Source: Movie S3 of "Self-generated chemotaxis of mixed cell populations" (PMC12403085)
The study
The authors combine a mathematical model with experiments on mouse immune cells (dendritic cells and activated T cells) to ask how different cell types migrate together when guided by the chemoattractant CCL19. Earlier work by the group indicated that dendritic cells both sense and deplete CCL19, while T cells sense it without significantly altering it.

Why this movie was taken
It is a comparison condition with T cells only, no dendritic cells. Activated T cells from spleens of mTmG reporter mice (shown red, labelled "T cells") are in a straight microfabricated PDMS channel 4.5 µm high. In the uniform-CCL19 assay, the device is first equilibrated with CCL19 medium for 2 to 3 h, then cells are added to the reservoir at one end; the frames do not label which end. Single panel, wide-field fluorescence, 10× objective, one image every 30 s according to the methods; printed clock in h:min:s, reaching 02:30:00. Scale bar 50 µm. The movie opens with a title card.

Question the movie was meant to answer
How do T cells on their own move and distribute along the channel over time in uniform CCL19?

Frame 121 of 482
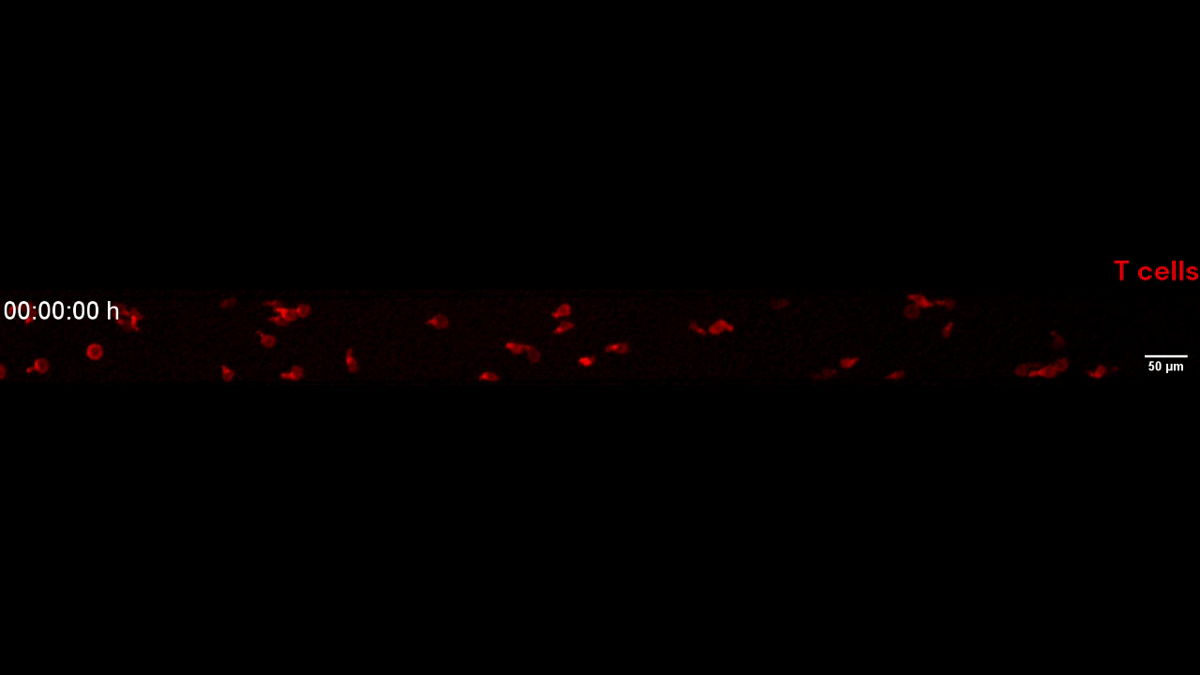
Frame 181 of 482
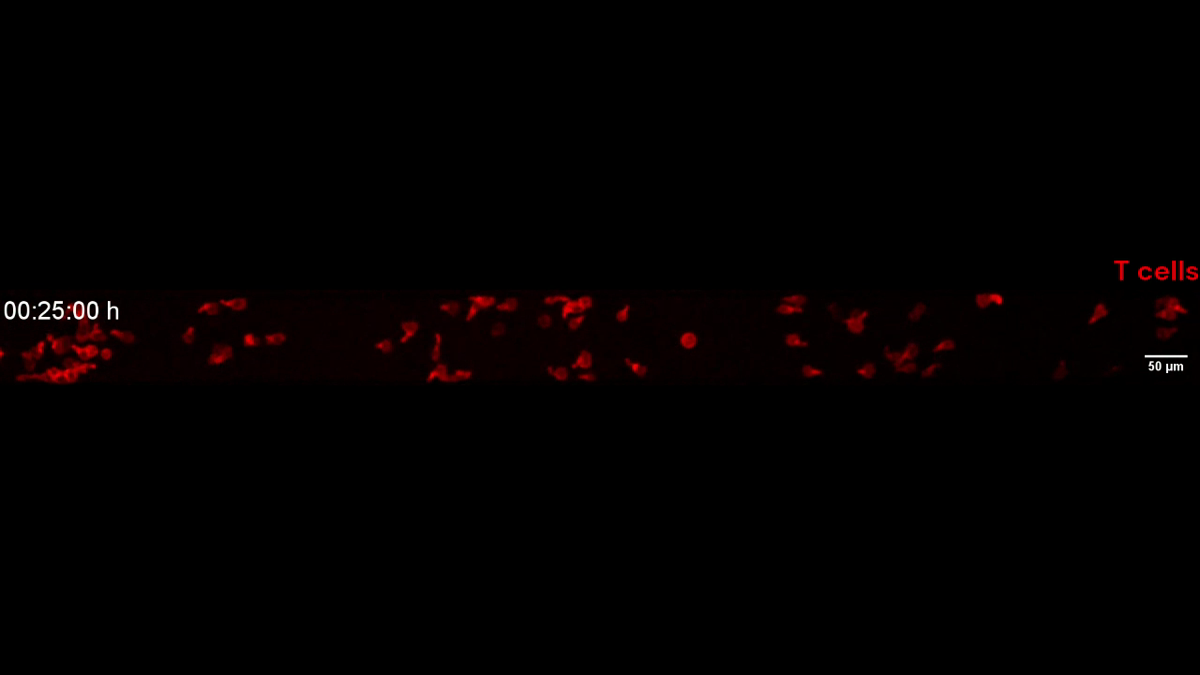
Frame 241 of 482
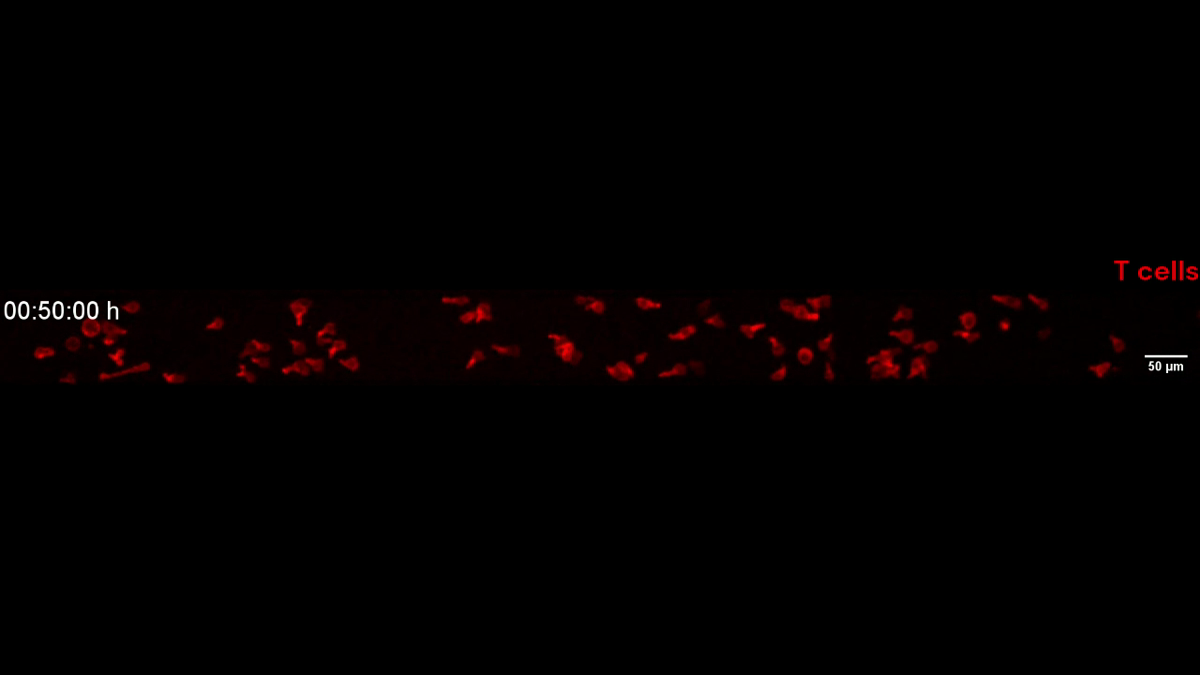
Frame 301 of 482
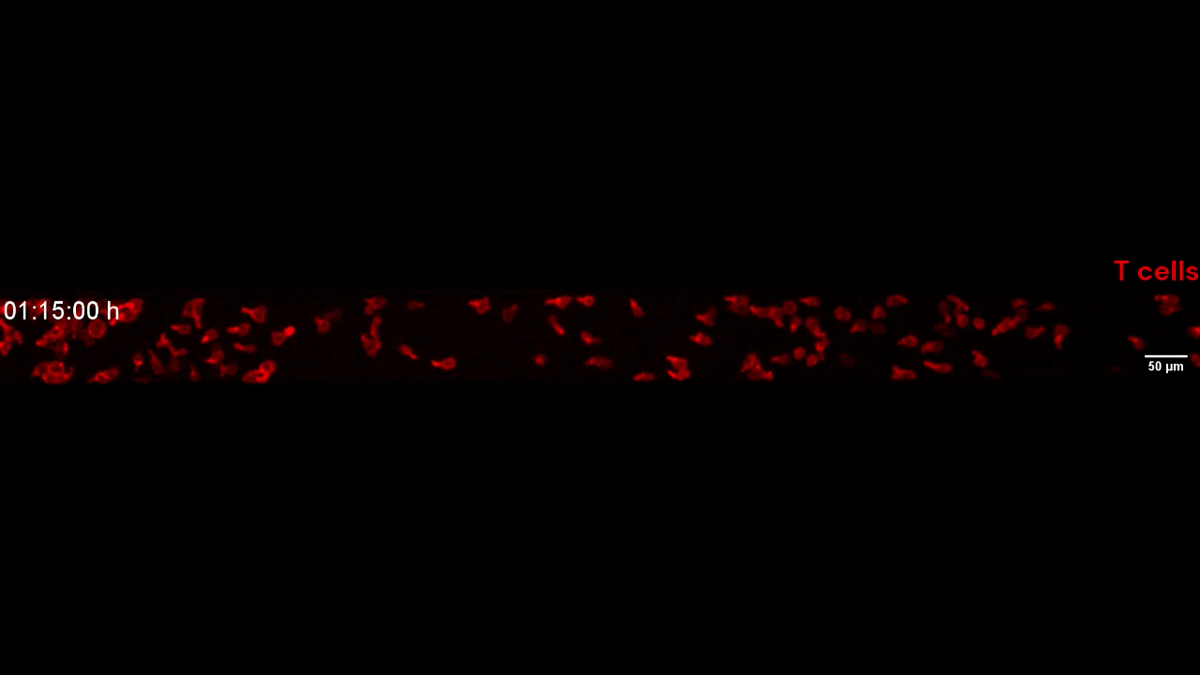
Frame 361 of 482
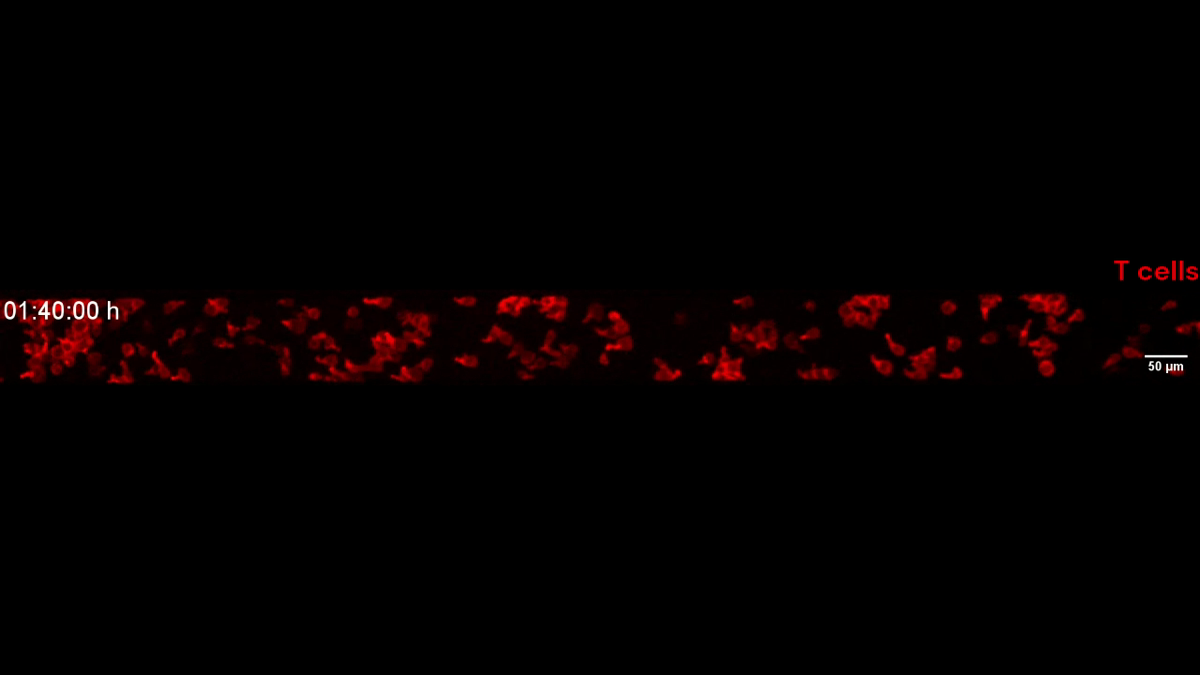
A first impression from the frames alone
Inward bias reaches the far third only as the channel fills: density-dependent directionality in T cells alone. Seen: early on, cells in the far third head inward and back about equally often. Once well over a hundred cells are present, inward runs outnumber returns several-fold there, and later bands all travel inward. Background: T cells are thought not to alter CCL19 much. Inference: one-sided supply with persistence may explain this. The same pattern is also expected if many T cells together deplete CCL19 or remove it through CCR7, creating a weak gradient that sparse cells cannot make. Contact-based alignment in crowds is a third option. This bears on the assumption that T cells are passive sensors.

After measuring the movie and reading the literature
T cells run inward without needing a crowd
In one movie of a channel said to hold evenly spread attractant, T cells already ran strongly inward in the near two thirds when few were present, and the later inward shift at the far end did not track crowding and is largely what one-sided supply of straight-running cells would give.

The first reader saw T cells in the far third head both ways at first, then inward once the channel filled, and suggested that many T cells together make a gradient that few cannot. What would settle the cause, CCL19 imaging or CCR7-deficient T cells alone, is not available, and there is one movie of this condition.

The shift is real. In the far third 55% of moving windows pointed inward over the first 37 min (64 tracks) and about 80% afterwards. A tracking-free correlation agrees. Immobile cells rule out drift and flow. Overlaying sparse footage to late-movie density left the far-third ratio at 0.53-0.61.

The density reading is not supported. The step is present by 37-50 min, and the ratio then stays flat while far-third detections more than double. At the same low local density the far-third share went from 0.54 to 0.84 as time passed (61 tracks each). Isolated cells are about as biased as crowded ones, and the pooled density coefficient is 0.12 [-0.10, 0.37], though a few bins hint the other way. In Movie S1, far-third T cells ahead of the dendritic cells were 0.65, 0.68 and 0.58 inward while cell number doubled.

What changes is mostly supply. Inward traffic triples while outward traffic stays roughly level. Unguided straight-running cells, fed with measured inflows, give 0.66, 0.86 and 0.77 inward against 0.55, 0.80 and 0.78. Those inflows come from the data, so this is partly built in.

Supply alone falls short nearer the entrance. In the first 50 min 12 outward crossings were counted at x=650 and none at x=430, against 32 and 28 inward. No run of an equal-turning model gave so few outward cells in the near third (0 of 400 at each of five rates). The direct evidence is thinner: 10 strict outward-to-inward turns against 6, and most outward tracks end before turning. Guided models also overshoot the early far third. So an early, low-density bias is seen in this movie; its cause is not.

The paper calls this condition random and undirected, about 1 um/min, from mean position. That measure hardly moves when the whole field fills: I get 0.46 um/min, against 3.5-14.8 um/min tracked by third.

The simplest source, an inference, is uneven CCL19: it was loaded at one reservoir and cells were added at the other. T cell depletion, including by the pellet, remains possible. The nearest paper opened, PMC8033042, already describes a biased random walk of T cells toward CCL19; what is left is the positional bias in a nominally uniform field.

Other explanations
A. Depletion of CCL19 by T cells inside the channel. For: bias reaches the far third later than the near third; some density hints (middle third 37-80 min, 0.91 with more than 14 neighbours versus 0.75-0.78; far third late, 0.80 versus 0.63 at 7 or fewer, only 10 tracks; far third early, 0.69 with 1-2 close neighbours versus 0.54 isolated, intervals overlapping). Against: at the same low local density (7 or fewer neighbours within 60 px along the channel) far-third bias goes from 0.54 at 0-37 min (61 tracks) to 0.84 at 37-80 min (61 tracks); isolated far cells are 0.90 at 50-80 min (51 tracks); pooled density coefficient 0.12 [-0.10, 0.37]. Depletion elsewhere in the channel could still act at a distance. Probability 0.13.
A2. The T cell pellet in the entrance reservoir as sink: not excluded, 0.08.
B. Contact alignment or pushing. For: bands travel inward. Against: isolated cells are as biased as crowded ones in nearly every comparison. Probability 0.05.
C. Supply and persistence with no guidance anywhere. For: fits the far third. Against: near and middle outward deficits (middle P 0.005 or less at every turning rate). It uses fixed speeds and few initial cells. Probability 0.12.
D. Tracking artefact, drift or flow: 0.02.

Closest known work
Nearest opened: PMC8033042. Human T cells under agarose in a CCL19 gradient do a biased random walk, little different from uniform CCL19. Same: modest direction on rapid motility, T cells alone tested. Differs: human cells, imposed gradient, no position or density analysis.
PMC12403085 (opened): same movie, called random and undirected.
PMC7669268 (search abstract only): cytotoxic T cells recruit each other by CCL3/CCL4; secretion, not depletion.
PMC3064588, PMC3355119 (openings only): T cells in imposed CCL19/CCL21 fields; CCR2 as scavenger.
The group's earlier DC sensor-and-sink paper was not returned by the searches and not read.
Left as new: a low-density inward bias by position in this one nominally uniform movie.

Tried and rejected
Density as driver: matched local-density bins and clustered logistic fit, no clear effect, with a few opposing hints listed under rivals. Contact alignment. Crowding artefact for the far-third ratio. Far-third turning rates: no early difference (7 vs 6 events, p=0.41); 3.0x late, but late rates fail the overlay check, and strict late far-third turns are 14 vs 11. KO movie as a no-sensing control: far region nearly empty, cells among DCs, and they too are mostly inward; red-blue pixel correlation 0.03 does not exclude bleed-through. First crop used wrong rows.

